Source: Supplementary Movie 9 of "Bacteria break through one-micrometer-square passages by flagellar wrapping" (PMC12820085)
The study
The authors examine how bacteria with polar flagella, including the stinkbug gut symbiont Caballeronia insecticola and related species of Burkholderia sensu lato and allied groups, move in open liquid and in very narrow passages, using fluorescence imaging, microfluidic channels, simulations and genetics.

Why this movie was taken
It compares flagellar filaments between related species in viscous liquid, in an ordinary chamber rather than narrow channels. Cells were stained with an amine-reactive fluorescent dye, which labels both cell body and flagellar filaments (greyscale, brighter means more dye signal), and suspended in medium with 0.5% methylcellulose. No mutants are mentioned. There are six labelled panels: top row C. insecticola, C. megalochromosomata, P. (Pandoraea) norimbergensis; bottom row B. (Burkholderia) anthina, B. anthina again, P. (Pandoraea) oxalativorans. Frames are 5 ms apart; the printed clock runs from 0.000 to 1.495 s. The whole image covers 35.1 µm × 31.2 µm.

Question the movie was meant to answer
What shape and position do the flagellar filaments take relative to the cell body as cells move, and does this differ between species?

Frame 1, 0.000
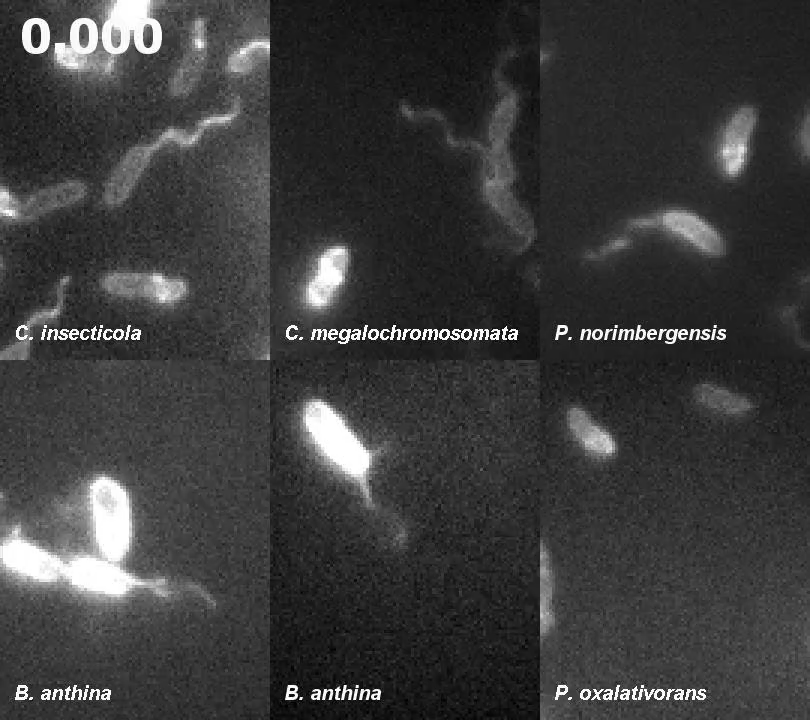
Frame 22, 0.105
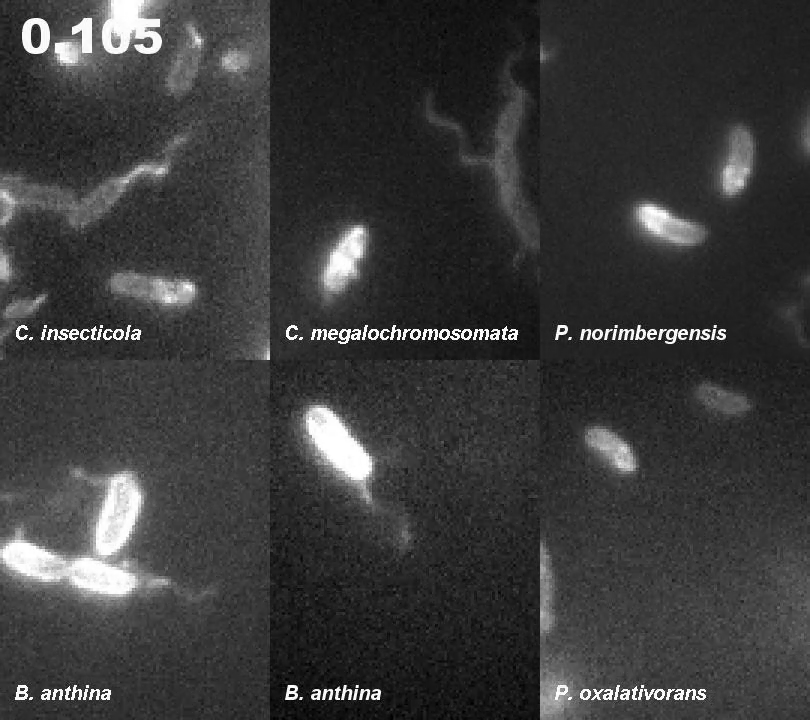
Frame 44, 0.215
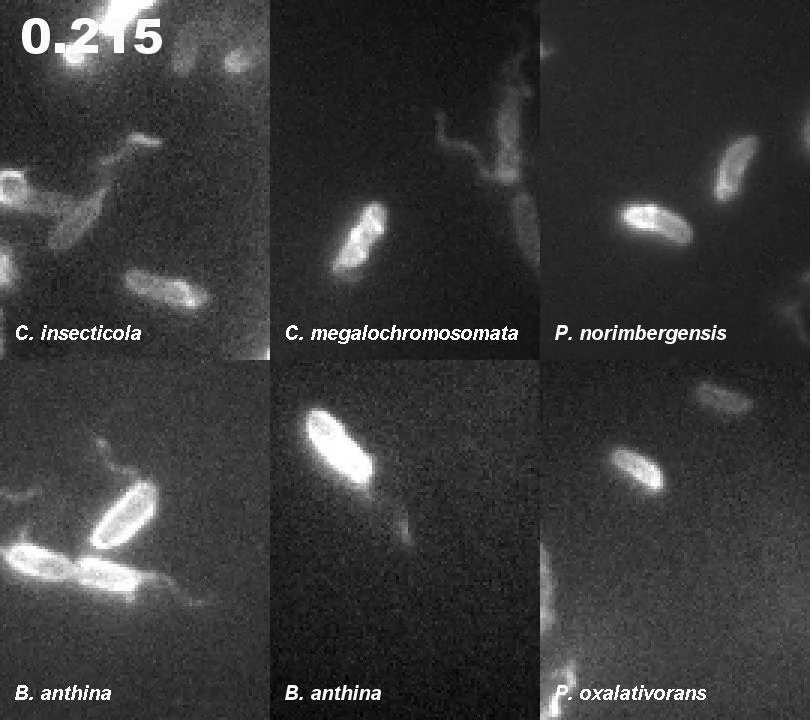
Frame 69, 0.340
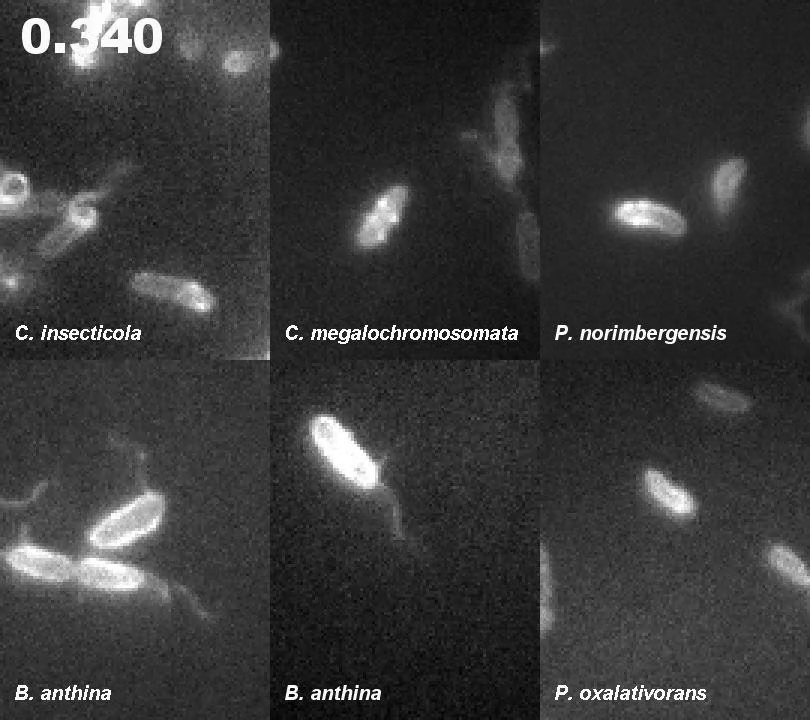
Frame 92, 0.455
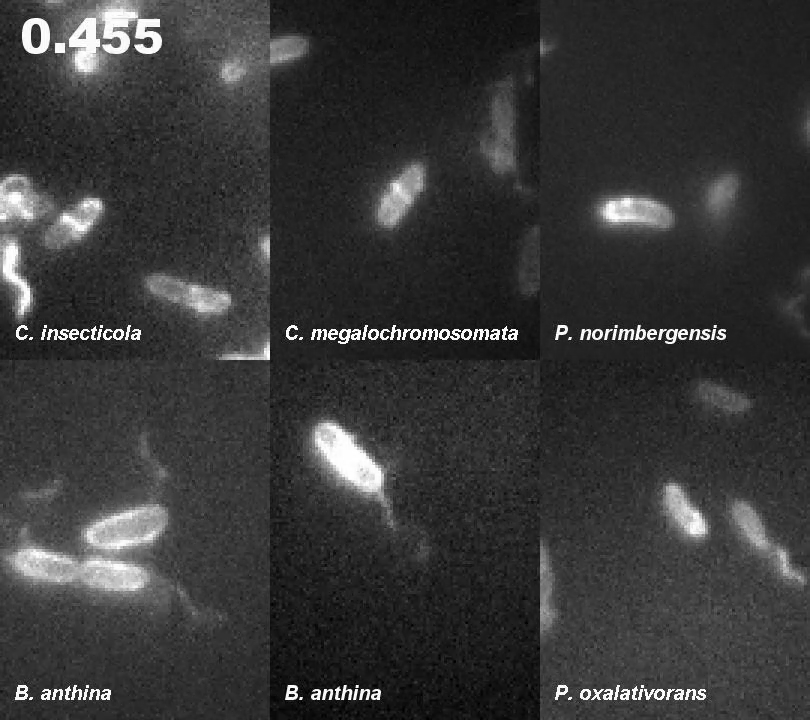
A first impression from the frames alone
Steady slow pulling by a leading, unwrapped filament in viscous liquid. Seen: the cell moves about 3 µm in 1.5 s toward its own filament, whose shape repeats about ten times per second with bends running from tip to base. It does not stall or form a collar. In the wrapping species, cells that move with the flagellated pole first carry coils instead. Inference: this filament-hook system sustains reverse thrust under a load at which the others fold, possibly because torque is low or the filament or hook is stiff. Slow drift is a weaker alternative, because the motion follows the cell axis and stays steady.

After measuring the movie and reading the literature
A bacterium pulled forward by its front flagellum
In a thick liquid, the one free Burkholderia anthina cell in this movie moves slowly and without stopping toward an open, turning filament in front of it, a pulling mode known in other bacteria; why the filament stays open was not tested.

Limits first. This is one free cell. There are no tracer beads, no torque or hook measurement in the cell, and no viscosity series, so the mechanism is untested. One of the three B. anthina cells I measured folds its filament, which speaks against a general rule.

A polar flagellum can push a cell, pull it, or wrap round it. The source paper shows that some symbionts wrap while B. anthina, with a stiffer hook, does not. Here 1 of 1 free B. anthina cell moves 2.9 µm in about 1.45 s toward its own filament, at 1.9 µm/s along its axis and without stalling. The filament stays open; its bends pass at 10.7 Hz from tip to cell, with apparent pitch 2.6 µm and radius about 0.4 µm. No filament is visible at the rear. In 2 of 2 cells moving away from their filaments, P. oxalativorans and C. megalochromosomata, the bends run the other way. I take the motion as pulling (about 90%). Against it, the heading lies 7-12 degrees off the axis and turned with the axis in only one of two intervals; near the cell the bend phase is almost flat, and a fit weighted there gives pitch 5.8 µm, same direction.

The interpretation is partly supported. The paper reports a roughly fivefold stiffer hook in B. anthina and changes behaviour by exchanging hook genes. A published model has hook stiffness and torque separate pulling from wrapping, and P. putida stator mutants link torque to these modes. A stiff hook with modest torque is my leading inference, at about 50%. The comparison of rates is mixed: the two pushers turn about six and two times faster. A stuck B. anthina neighbour turned at about 11 Hz and then folded, while another stuck cell kept an open filament with tip-to-base bends. A motor weakened by label or light remains possible (about 30%).

None of four other movies opened repeats it. The paper holds the movie and the non-wrapping conclusion, but Fig. 3f does not divide unwrapped cells into pushed and pulled, and I found no account of this run in the passages read. Stable pulling by a polar bundle is known in P. putida. What remains new is one example in B. anthina. The next step is to score push, pull and ring separately in many B. anthina cells, with beads and rotation rate, across viscosities and hook swaps.

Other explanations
Of the motion: passive or stage drift about 6% (for: no tracer, off-axis component, heading did not follow the axis in the second interval; against: pulling-direction bends and motion mainly along the axis). Hidden rear flagellum about 2% (none seen in rear kymographs). Aliased fast filament with reversed wave about 1% (sharp in 5-ms frames).
Of the non-folding: motor weakened by labelling or light about 30% (for: rate 11.4 to 9.6 Hz though not monotonic, 1.9 µm/s against 14.7 in plain medium; against: viscosity alone could slow it). Filament stiffness or shape instead of hook about 10% (pitch 2.6 µm, near about 2.4 µm estimated by eye from one crest at rest in S14, a check, so no coil form; stiffness unmeasured). Other or chance, such as not yet having folded in 1.5 s, about 10%.

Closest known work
Nearest: PMC5711944 (opened in passages): stable pulling by a polar bundle in P. putida. Same mode; different species. PMC9021275 (opened in passages): model in which hook stiffness and torque separate pull from wrapping; same explanation, no B. anthina. PMC9765564 (opened in passages): P. putida stator mutants, torque and viscosity change pull versus wrapped. PMC12820085 (source, opened): non-wrapping stiff-hook B. anthina, pulling run not described in the passages read. PMC8478464 and PMC7010408 (not opened; abstract openings only): leads on push/pull in V. cholerae and magnetotactic cocci. Left as new: one example in B. anthina with its rate and wave direction.

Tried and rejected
First fits on the two pushers locked onto slow body wobble (8.9 and 5 Hz) and gave meaningless pitch; refitted at 65 and 23 Hz. Per-pixel frequency maps of the left B. anthina panel: dominated by slow body motion. Body roll from the side stub: too faint for a rate. Handedness from focus: undecidable, the side of focus is unknown. Post-fold rotation rate: not measured. Later interval of the lower-right cell: filament leaves the band, weak fit. The claim that flagellated-pole-first cells of wrapping species carry coils was not counted by me.

